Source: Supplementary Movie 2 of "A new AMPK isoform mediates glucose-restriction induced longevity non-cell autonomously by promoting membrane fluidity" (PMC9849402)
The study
The authors feed C. elegans either control E. coli (ad libitum, AL diet) or ΔsucA mutant E. coli with low intracellular glucose (glucose-restricted, GR diet), and test how the diet affects lifespan, fat metabolism and cell membranes.

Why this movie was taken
It is one of a pair (Movies 1 and 2) of fluorescence recovery after photobleaching (FRAP) recordings in control-background worms on the two diets. From the order in the text this one is probably the GR diet, but neither caption nor frames say so. Green is membrane-associated GFP (GFP-CAAX, strain QC114) expressed in intestinal cells of a live L2-L3 larva. Single confocal view. By the methods, a circle of 0.75 µm radius on the intestinal membrane is bleached with a 488 nm laser for 5 s, then imaged every 2.0 s for 90 s; the file has 41 frames and no printed clock or scale bar. The small cyan "1" probably numbers the bleach region.

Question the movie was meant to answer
After bleaching, does membrane GFP signal return in the spot, how fast and how fully, for comparison between diets?

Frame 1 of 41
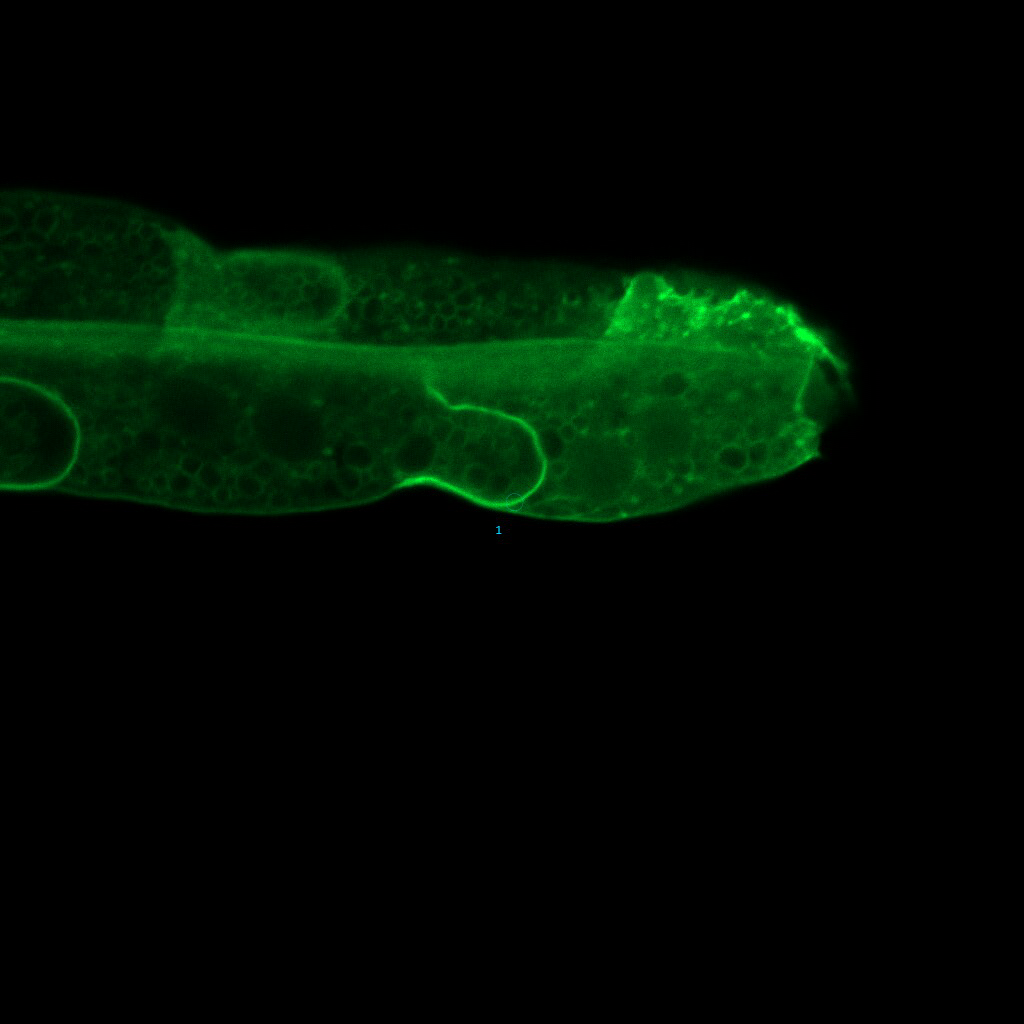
The intestine of this larva is a tube of large, polarised epithelial cells that absorb food, store fat and exchange lipids with the rest of the body. Their plasma membranes carry GFP-CAAX, whose lipid-modified tail is expected to anchor it to the cytoplasmic leaflet, so it can drift sideways with the surrounding lipids. The sharp curved line is probably where one gut cell bulges against its neighbour; two labelled membranes pressed together there would explain why it outshines the thin outer, basal edge. The broad, hazy band along the gut's midline is probably apical membrane around the lumen, cut obliquely. Many rounded compartments exclude GFP and have faint rims, consistent with lipid droplets or gut granules, while the larger dim areas may be nuclei.

The experiment will destroy fluorescence in a small patch of this membrane without removing the membrane itself. Intact GFP must then arrive from outside, mainly by lateral diffusion, possibly helped by cytosolic exchange or vesicle delivery, so the speed and extent of return report how mobile the anchored protein is, an indirect readout of membrane fluidity.

The membrane now appears to be in its prebleach state: GFP-CAAX runs unbroken through the marked circle, near the basal end of the contact, with no obvious gap.

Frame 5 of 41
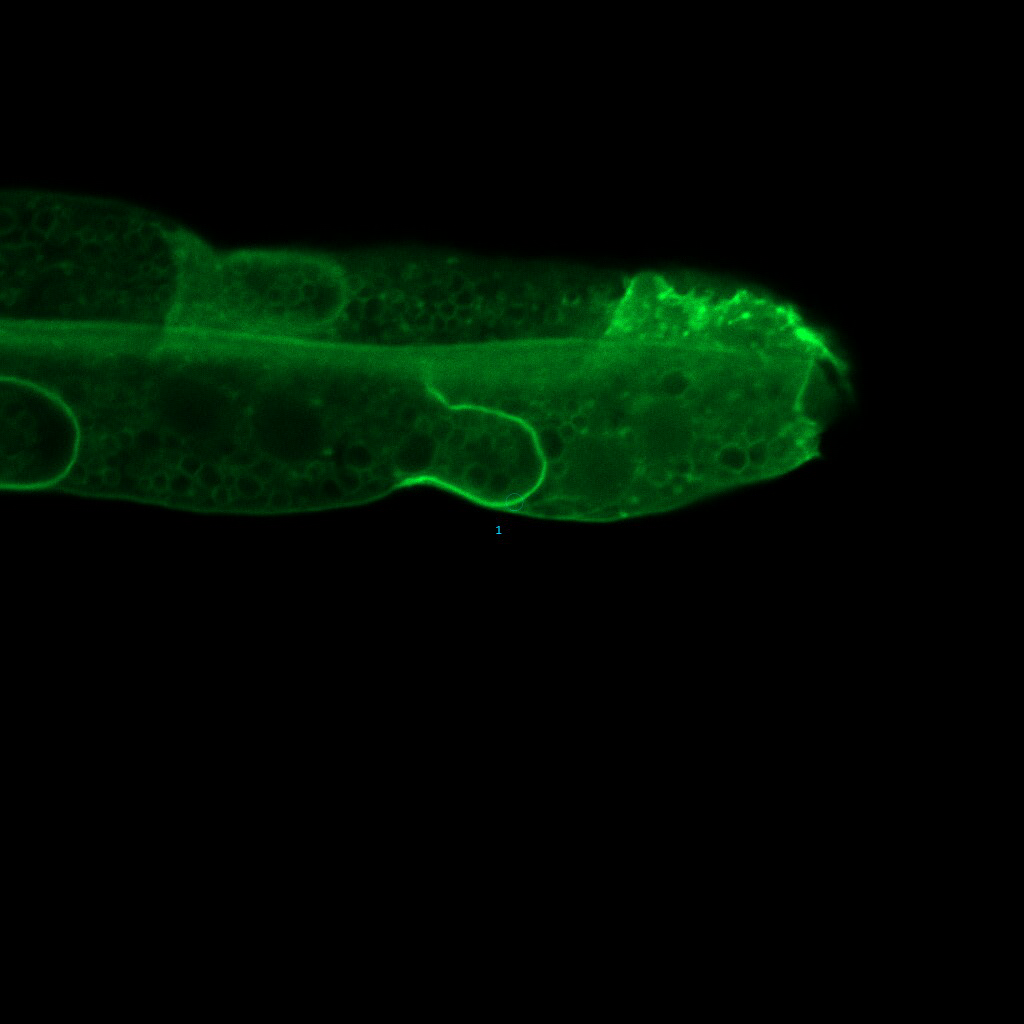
The gut membrane is at steady state, with no bleaching to recover from yet. GFP-CAAX remains continuous through the marked circle and along the rest of the curved cell contact, and its level in the circle varies by only about 1% over these five frames, with no downward trend beyond that. These frames are therefore a true prebleach baseline.

A steady signal does not mean a still membrane. Anchored GFP molecules are probably trading places along the bilayer all the time, but because arrivals balance departures, that movement stays invisible until some of them are darkened.

The cells themselves also hold steady: the contact keeps its bulging shape, and the rimmed compartments and bright membrane clusters at the end of the gut stay in place. With the tissue this still, a later loss of signal confined to the circle would be hard to blame on the worm moving.

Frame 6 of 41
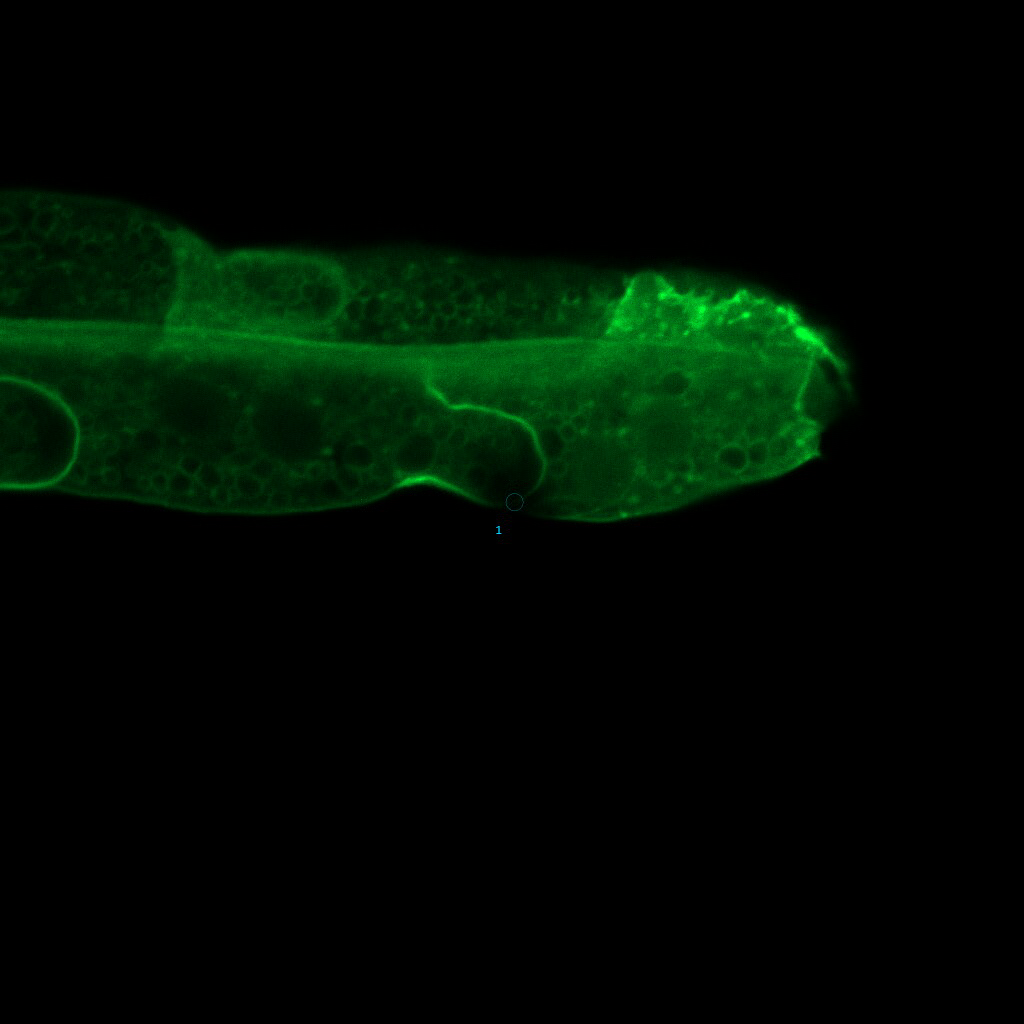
The bleach has now hit: GFP-CAAX on the contact inside the circle falls to roughly a tenth of its starting level. The tissue has not shifted and the remaining contact keeps its curve, so the fluorophores were probably destroyed while the membrane stayed whole.

The loss reaches well beyond the circle. If the drawn circle has the stated 0.75 µm radius, more than half the signal is gone over some 8 to 9 µm of contact, fading gradually along both arms and along the nearby basal membrane. A graded edge is expected if GFP-CAAX diffuses during the 5 s bleach: darkened molecules leave while fresh ones enter and are bleached in turn. Stray laser light around the focus probably contributes too.

The haze and compartment rims dim inside both cells, not just in the bulging lobe. At the same distance from the circle, the lobe and its neighbour lose nearly the same fraction, about half at 3 to 4 µm; only farther out is the lobe somewhat darker. Both cells have therefore lost part of their local GFP, and each will have to refill its own side of the contact from more distant membrane or from inside.

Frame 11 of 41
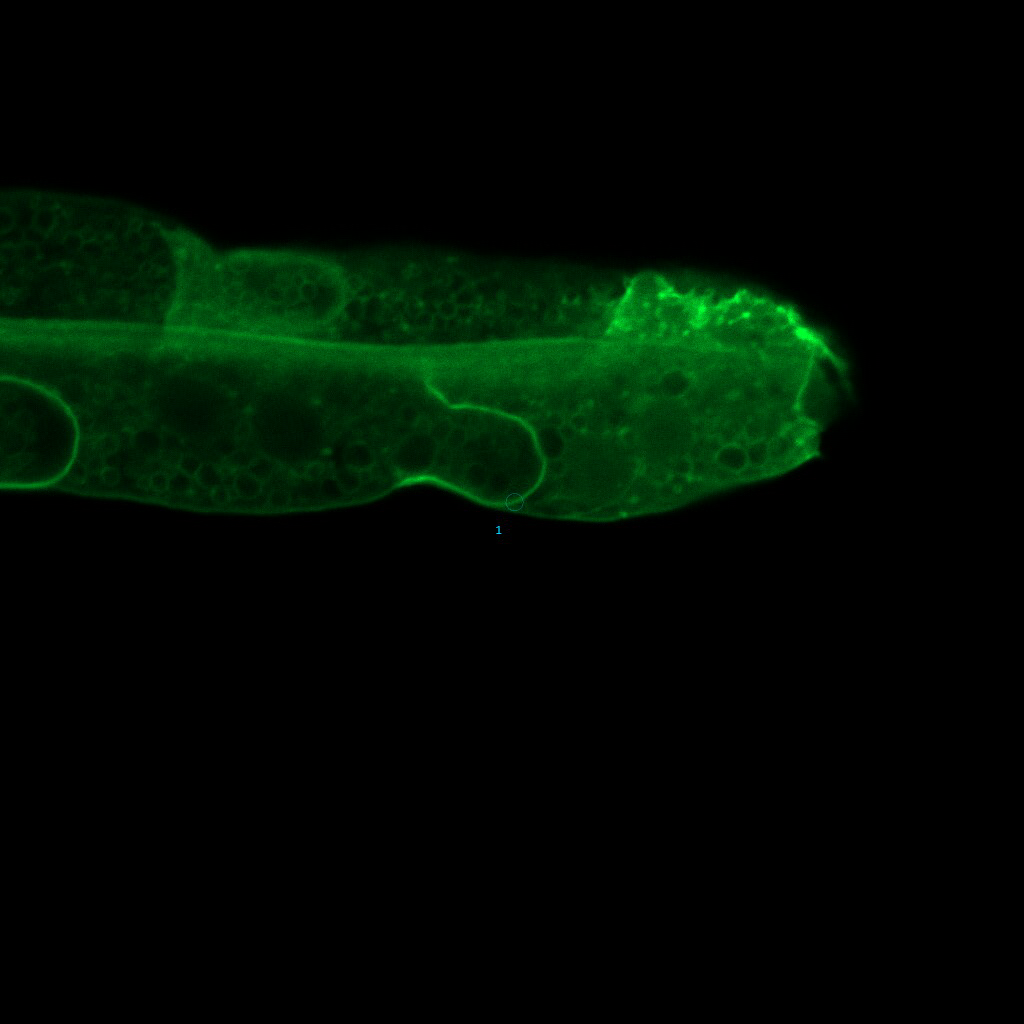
The gut membrane is refilling quickly with intact GFP-CAAX. A faint line already rejoins the two arms through the circle at frame 7, and by frame 11, about 10 s after the bleach image at the stated 2 s interval, the circle has climbed from about a tenth to just over half of its starting level, with each frame adding less than the last. The lobe regains the same outline, so the laser darkened fluorophores but left the bilayer continuous.

The flanking contact pays for part of this. Between about 7 and 12 µm from the circle it dims further while the centre brightens, and contacts elsewhere in the gut do not. Intact molecules are leaving the arms and darkened ones are arriving, which is the signature of lateral exchange. No bright spots appear in the gap to suggest vesicle delivery, and new GFP synthesis would be far too slow.

The arms cannot be the only source, because the imaged contact as a whole also gains signal. The membrane sheet continues above and below the confocal plane and probably supplies the rest; internal GFP or recovery from a reversible dark state could add to it. The haze beside the contact has partly returned, but the middle of the lobe has gained little.

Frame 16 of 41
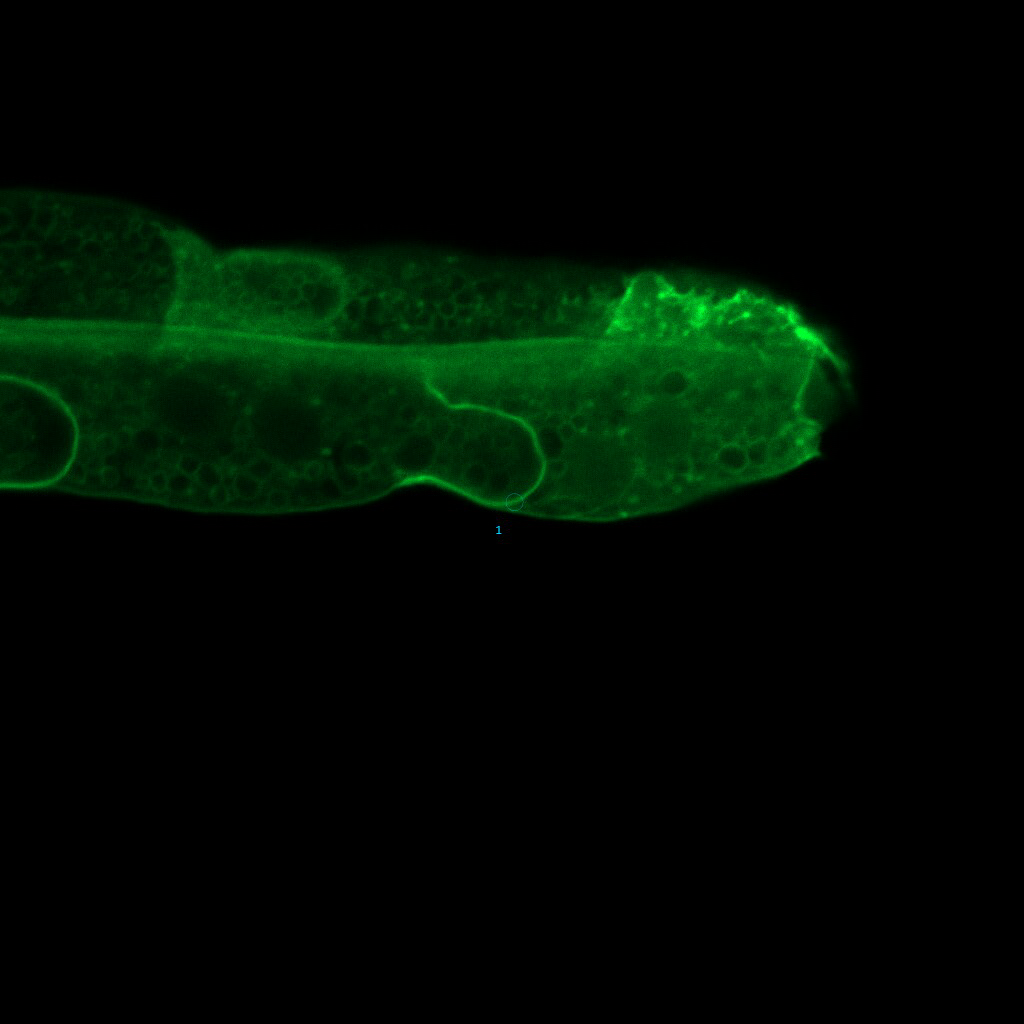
The contact has moved into the slow part of its recovery. Between frames 11 and 16, about 10 to 20 s after the bleach image at the stated interval, GFP-CAAX in the circle rises only from about 55% to 64% of its starting level, and the bleached stretch blends more evenly into both arms.

This slowing is what diffusion would produce: as intact and darkened molecules mix, the gradient driving net arrival flattens. The arms 7 to 12 µm away, which had been losing signal, now hold nearly steady at a little over three quarters of their starting level. Because the bleach spread over micrometres, the last of the refilling must come from farther away, and diffusion time rises with the square of distance. Recovery speed here therefore probably reflects the size of the depleted zone as well as membrane fluidity.

A remaining deficit need not mean trapped protein, since the arms themselves are depleted. The lobe keeps its shape, and no bright carriers appear at the contact, so lateral diffusion remains the simplest explanation. The lobe's inner haze is also brightening, from about 65% to 70%.

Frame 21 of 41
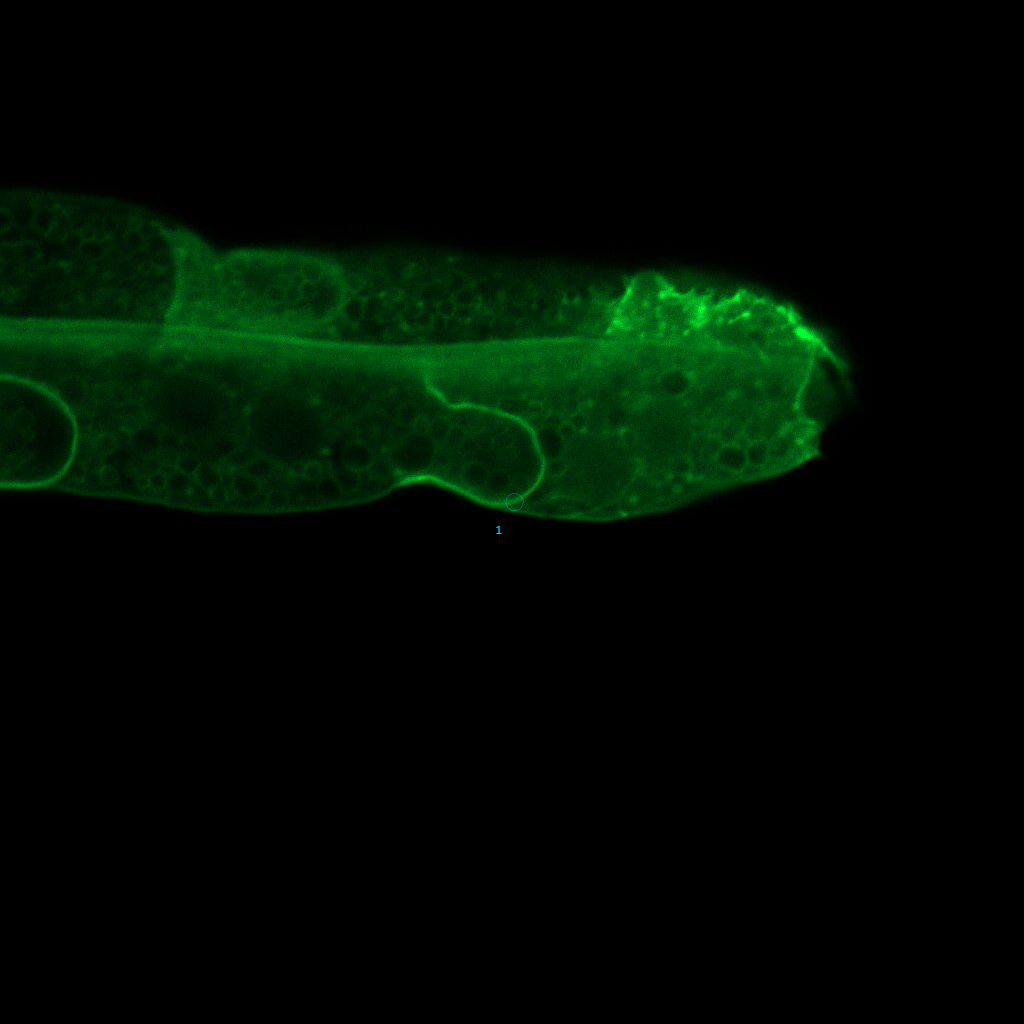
The contact is close to a plateau: GFP-CAAX in the circle gains only about two to three percentage points between frames 16 and 21, about 20 to 30 s after the bleach image at the stated interval, reaching roughly two thirds of its starting level. Anchored molecules are probably still moving, but arrivals now nearly balance departures, so the early rise carries most of the information about mobility.

If the contact is two pressed membranes, as suggested earlier, each must refill from its own cell, because a protein anchored to the inner leaflet cannot cross to the neighbour. The circle would then report the average of two recoveries, and the slower one could be hidden in this flat phase.

The inside of the lobe has not levelled off; its haze climbs from about 70% to 75%. Internal GFP is therefore refilling more slowly than the membrane.

Unbleached regions have begun to fade slightly. A distant contact is down about 3%, and the clusters and midline membrane about 7%, from repeated imaging and perhaps slow drift in focus. A little continued recovery at the contact could be offset by this loss.

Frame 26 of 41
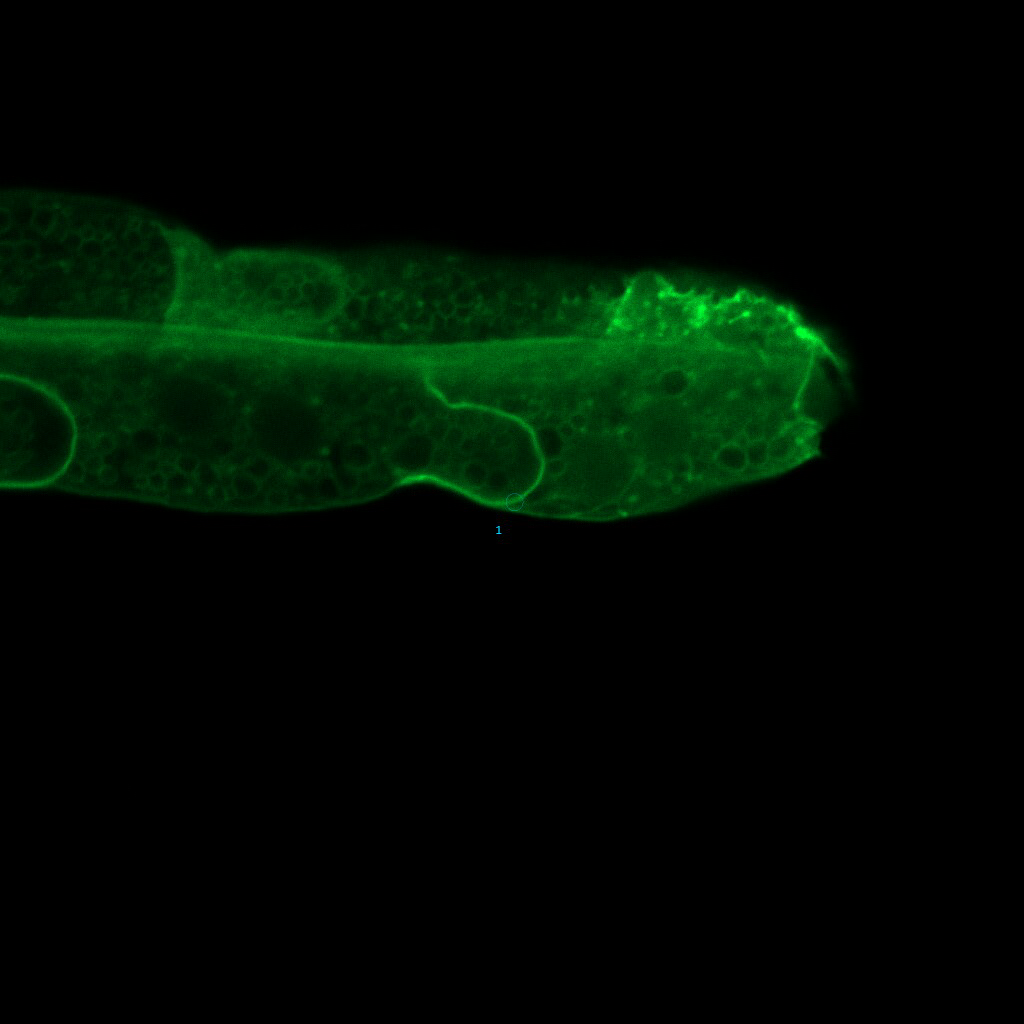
The contact is nearly flat: between frames 21 and 26, about 30 to 40 s after the bleach image at the stated interval, GFP-CAAX in the circle creeps up by only one or two percentage points, to about 67% of its starting level. A large, slowly returning membrane pool would have kept brightening this stretch, so any such fraction is probably small or too slow to see here.

The lobe's interior is still gaining, from about 75% to 78%. Compartment membranes and haze are probably exchanging GFP with the rest of the cell on a slower clock than the plasma membrane, though out-of-focus membrane could also contribute.

The worm is unlikely to be changing its membrane composition on this timescale. In other work, C. elegans adjusts fluidity by altering fatty-acid desaturation and phospholipid make-up, with PAQR-2 and IGLR-2 acting as a sensor that prevents rigidity (PMC6116961), and those responses probably take hours or longer. The recovery therefore samples a bilayer already set by diet and metabolism.

The lobe and its rimmed compartments keep their form. Membrane architecture can thus stay fixed while anchored proteins move within it.

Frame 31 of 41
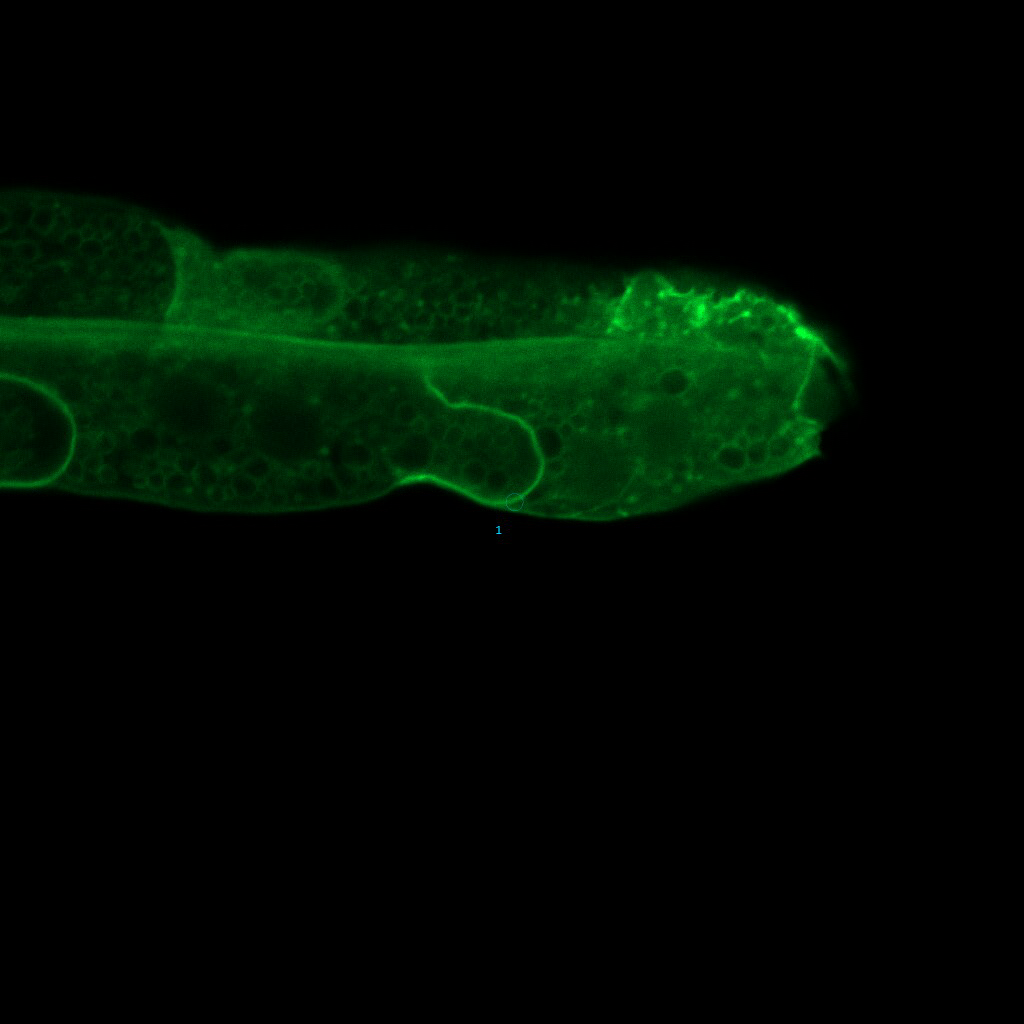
The contact is at its plateau. From about 40 to 50 s after the bleach image at the stated interval, GFP-CAAX in the circle stays at 68 to 69% of its starting level, with no trend beyond the flicker. The flat phase has now lasted longer than the main rise, which makes a large membrane pool returning over tens of seconds less likely. Protein held in place for longer would show up only as part of the lasting deficit.

The cell interior is less settled than the contact. The lobe's haze continues its slow rise, from about 78% to 81%, and so does the haze just across the contact in the neighbouring cell. Internal GFP is probably still exchanging with less depleted parts of each cell.

The rimmed compartments inside the lobe keep their arrangement, so large organelles are not being swept along, and bulk cytoplasmic flow is an unlikely carrier. The tissue itself is creeping: the lobe at the far end of the view has moved about 0.3 µm since the start, and the rim of the lobe in the opposite cell row has become fainter. The worm or the focus is drifting, so small interior changes need caution.

